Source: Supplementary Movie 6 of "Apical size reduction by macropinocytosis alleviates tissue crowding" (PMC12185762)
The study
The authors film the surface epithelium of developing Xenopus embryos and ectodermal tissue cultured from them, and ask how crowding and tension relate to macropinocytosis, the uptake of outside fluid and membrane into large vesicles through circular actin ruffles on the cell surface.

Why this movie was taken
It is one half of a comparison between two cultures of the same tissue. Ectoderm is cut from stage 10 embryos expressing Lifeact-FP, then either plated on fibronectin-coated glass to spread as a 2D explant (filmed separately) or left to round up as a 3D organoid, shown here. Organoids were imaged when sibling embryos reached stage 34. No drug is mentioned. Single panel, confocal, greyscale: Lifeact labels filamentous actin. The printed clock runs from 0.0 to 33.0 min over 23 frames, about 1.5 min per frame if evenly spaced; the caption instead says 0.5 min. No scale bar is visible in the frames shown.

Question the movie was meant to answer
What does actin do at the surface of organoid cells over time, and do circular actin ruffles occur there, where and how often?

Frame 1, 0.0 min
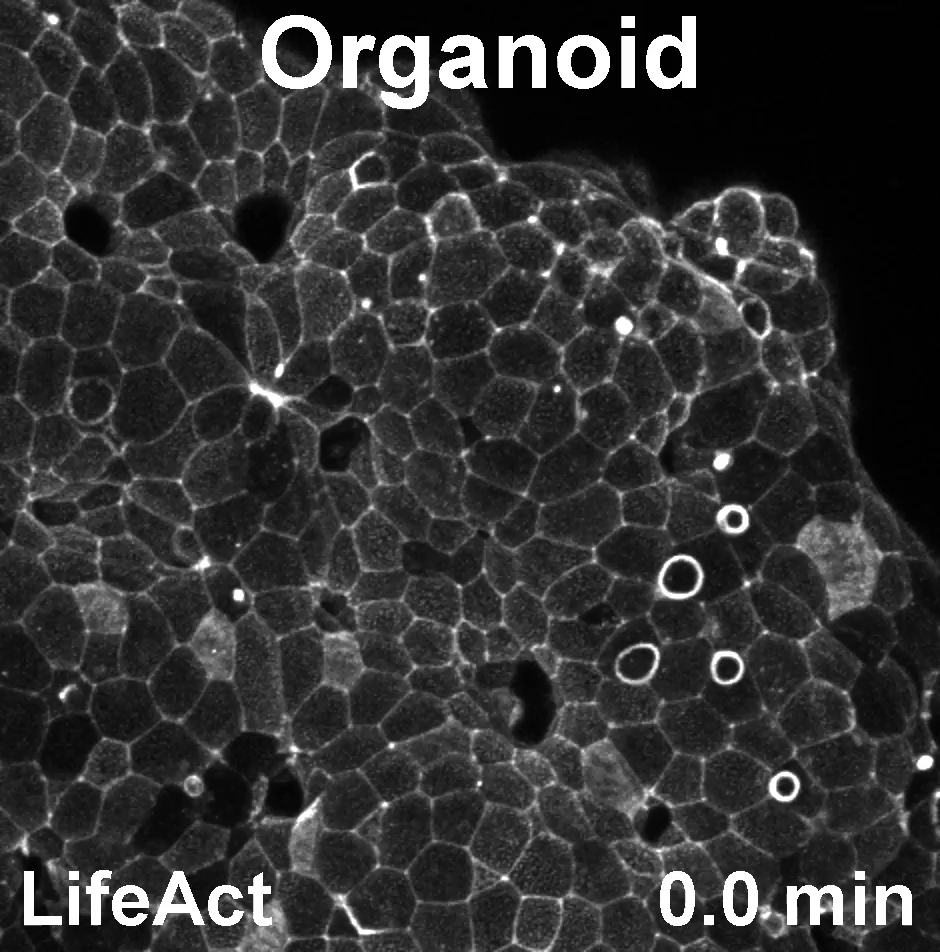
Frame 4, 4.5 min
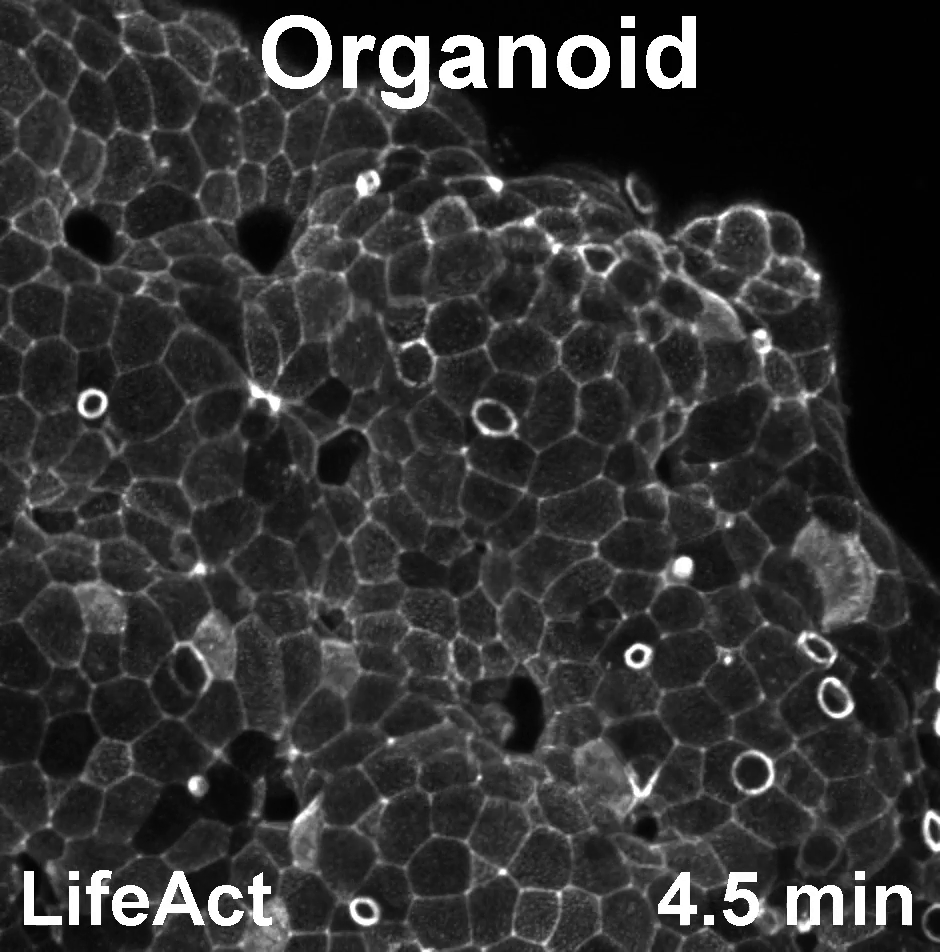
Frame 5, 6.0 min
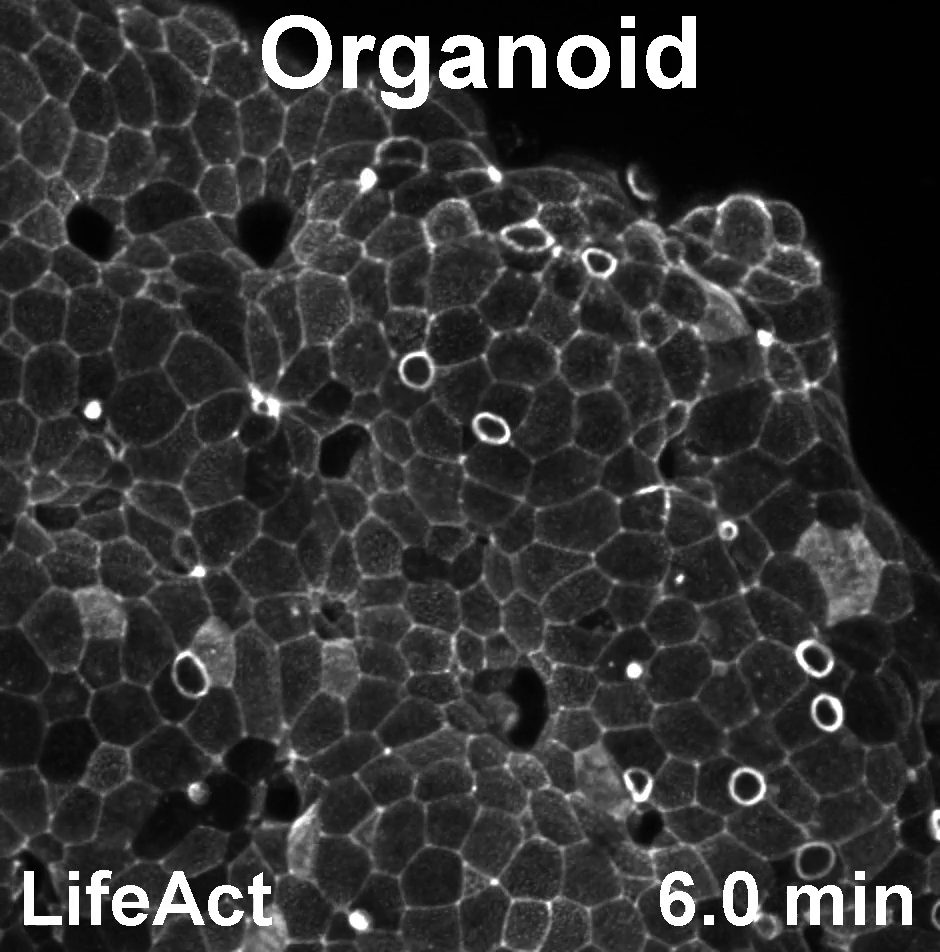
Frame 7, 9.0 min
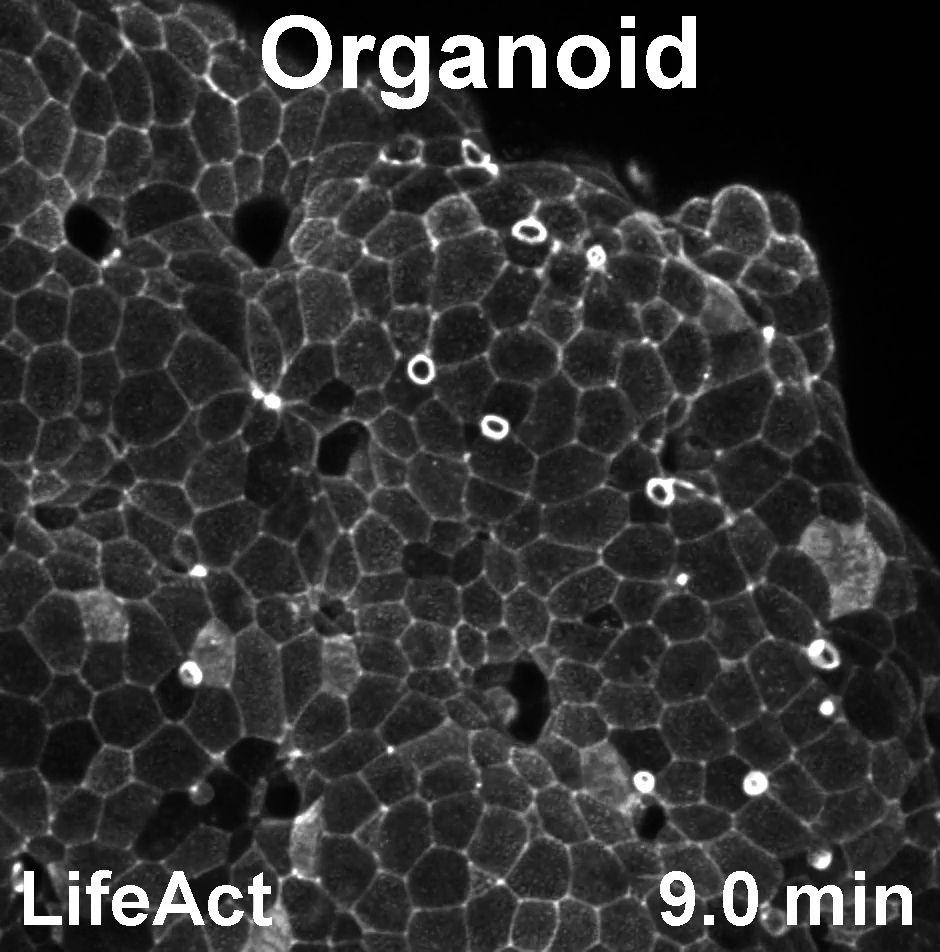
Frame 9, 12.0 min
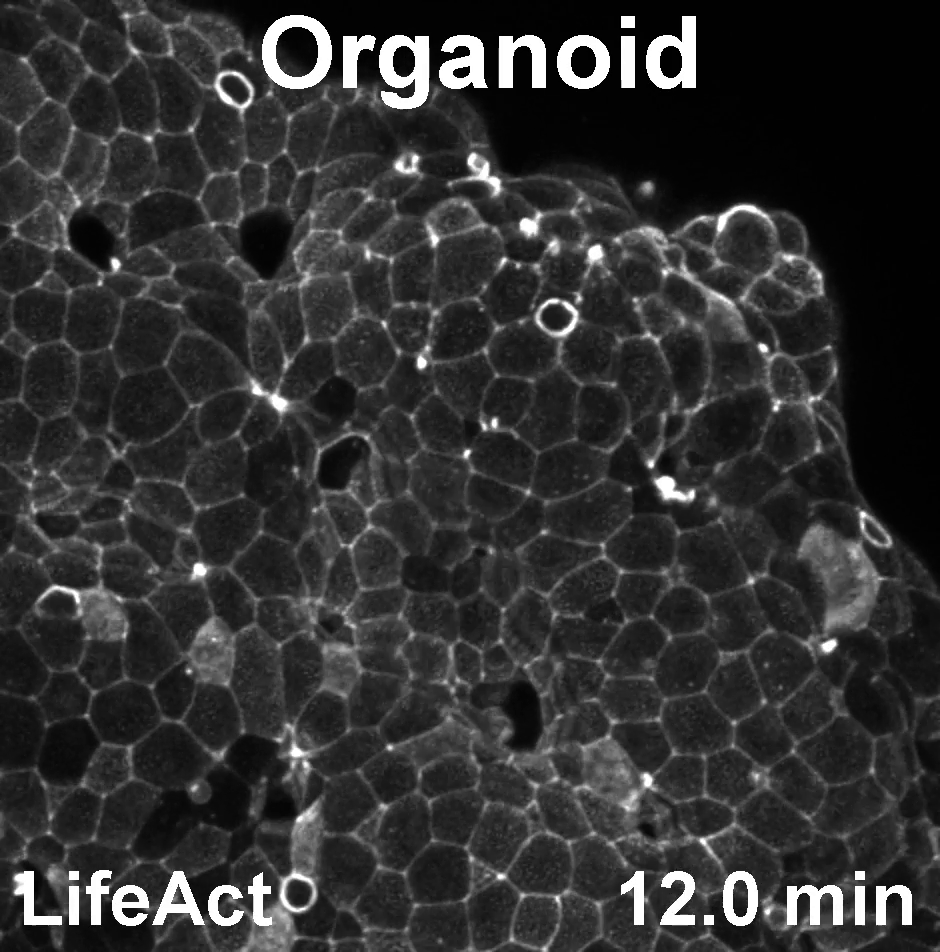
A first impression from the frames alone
The smallest, most crowded-looking cells appear not to ruffle, while medium and large cells around them do. Frames: open rings appear on the right flank, the upper dome, the left-hand large cells and the margins. I can find no clear ring in the central small-cell band in any of the 23 frames, and only a few along the edges of the bottom dome. If ruffling simply answered high packing, this band should be busy. Inference: these cells may already have spent their apical membrane, may sit in a groove under a different tension, may lack enough free apical surface to build a rim, or may be a different cell type. Local crowding may then set ruffling by its history rather than by current cell density.

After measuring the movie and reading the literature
Quiet small-cell patch not clearly beyond chance
In one frog-tissue organoid, 35 small cells in the middle made no actin rings in 33 minutes, but an empty patch of that size would arise somewhere by chance in 41-46% of random placements, and small cells elsewhere in the field do make rings.

Three things that would decide this cannot be measured from the film: surface slope, tension, and what these cells did earlier. Everything below is one organoid.

Rings here begin as bright rims near a cell's boundary and close to a dot, and the cell usually ends smaller (15 cells, median 0.86 of start area, against 1.02 in others). The reader noticed that the tightly packed cells in the middle, and most of the lower dome, seem not to do this.

The narrow observation holds: 0 of 35 core cells had an event in 33 minutes. The wider one does not. The band drawn generously has 4 of 52, all at its edges, including an edge-on rim on the groove lip in frames 18-23. The dome has 2 of 24, close to the 3 expected.

Do small cells ruffle less? Per cell, yes: 2 of 60 in the smallest fifth, 11 of 60 in the largest. Per unit of projected surface the rate is about flat, 5.2 to 7.6 per 100,000 square pixels, and cells that later ruffled were as large as random patches of surface would select. Small size is no absolute bar.

Is the core emptier than that predicts? Alone, p is 0.035, but the patch was chosen because it was empty. An empty 35-cell patch turns up somewhere in 41-46% of placements. Against my reading, neighbourhoods of small cells had 2 events in 71 cells where area predicts 5.8 (P about 0.04-0.07 by cutoff), and the neighbour-area coefficient excludes zero, without correction for clustering. That residue may come from folds, real suppression or chance; I cannot separate them.

Other movies help only partly. In a compressed embryo, 32 of 54 of the smallest cells ruffled and 52 of 54 of the largest; the per-area rate falls with size instead of being flat, and small-cell neighbourhoods are not clearly spared (52 of 68 against 57 of 68). In an uncompressed embryo the size trend is borderline, p=0.059, 13 ruffling cells. No second organoid was available.

The paper plots density and event rate per culture (Fig 2f), with local effects around multiciliated cells and extrusions. I found no single-cell area plot. Hydra work shows stretch inhibits cups; fibroblast work shows ruffle size scales with cell size.

Conclusion: counts are seen; chance is the likeliest reading, not proven. Nothing here shows that crowding history sets ruffling. Slope-corrected stacks of several organoids would test it.

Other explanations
1) Folds and foreshortening: several small-cell zones lie by dark holes or the star focus, and one event there is edge-on. Could shrink projected area and hide rings. Untested, no z-stack; 20%. 
2) Real local suppression (higher tension, spent membrane, history): fits the neighbourhood residue. Against: no clear sparing in Movie 9 neighbourhoods, but compression is a different state. Core area varied only 0.97-1.04 of start, so no shrinkage during the film; earlier history unseen. 15%. 
3) A different cell type: no marker, so not excluded. Ruffling and non-ruffling cells do not differ in medial Lifeact or texture (p=0.81, 0.62), which does not test identity of the core cells; 5%. 
4) Too small to build a rim: contradicted as an absolute rule by 2 of 60 cells in the smallest fifth here and 32 of 54 in Movie 9; a partial handicap is not excluded. 
5) Dim label hiding rings: band intensity 46 vs 44 outside; unlikely.

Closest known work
Nearest: PMC12185762 (opened), the source paper: crowding raises macropinocytosis between tissues and stages, with local bias around multiciliated cells and extrusions. Left over here: a single-cell area comparison within one field, 38 events. PMC10916863 (opened, passages): in Hydra, stretch that enlarges apical area inhibits cups; cups counted per cell by field. Same mechanosensitivity, but compares states rather than cells within a tissue. PMC4289068 (opened, passages): in fibroblasts the maximal size of circular ruffles scales with cell size; about ruffle size, not how often ruffles start. PMC5481797 seen in search only.

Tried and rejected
Medial Lifeact, texture, eccentricity and distance to rim as predictors: not significant (p=0.81, 0.62, 0.09, 0.22). First Movie 1 segmentation (1007 pieces) was over-split; its p=0.025 was discarded for the merged version, p=0.059. Automatic bright-blob list held permanent junctions and rim clutter, so it was curated by eye. Own-area logistic coefficient 0.42 (0.00-1.00), borderline. Not run: repeating the counts with clear rings only, a cluster-corrected neighbourhood test, and independent per-frame outlines (areas come from one segmentation carried through the registration).

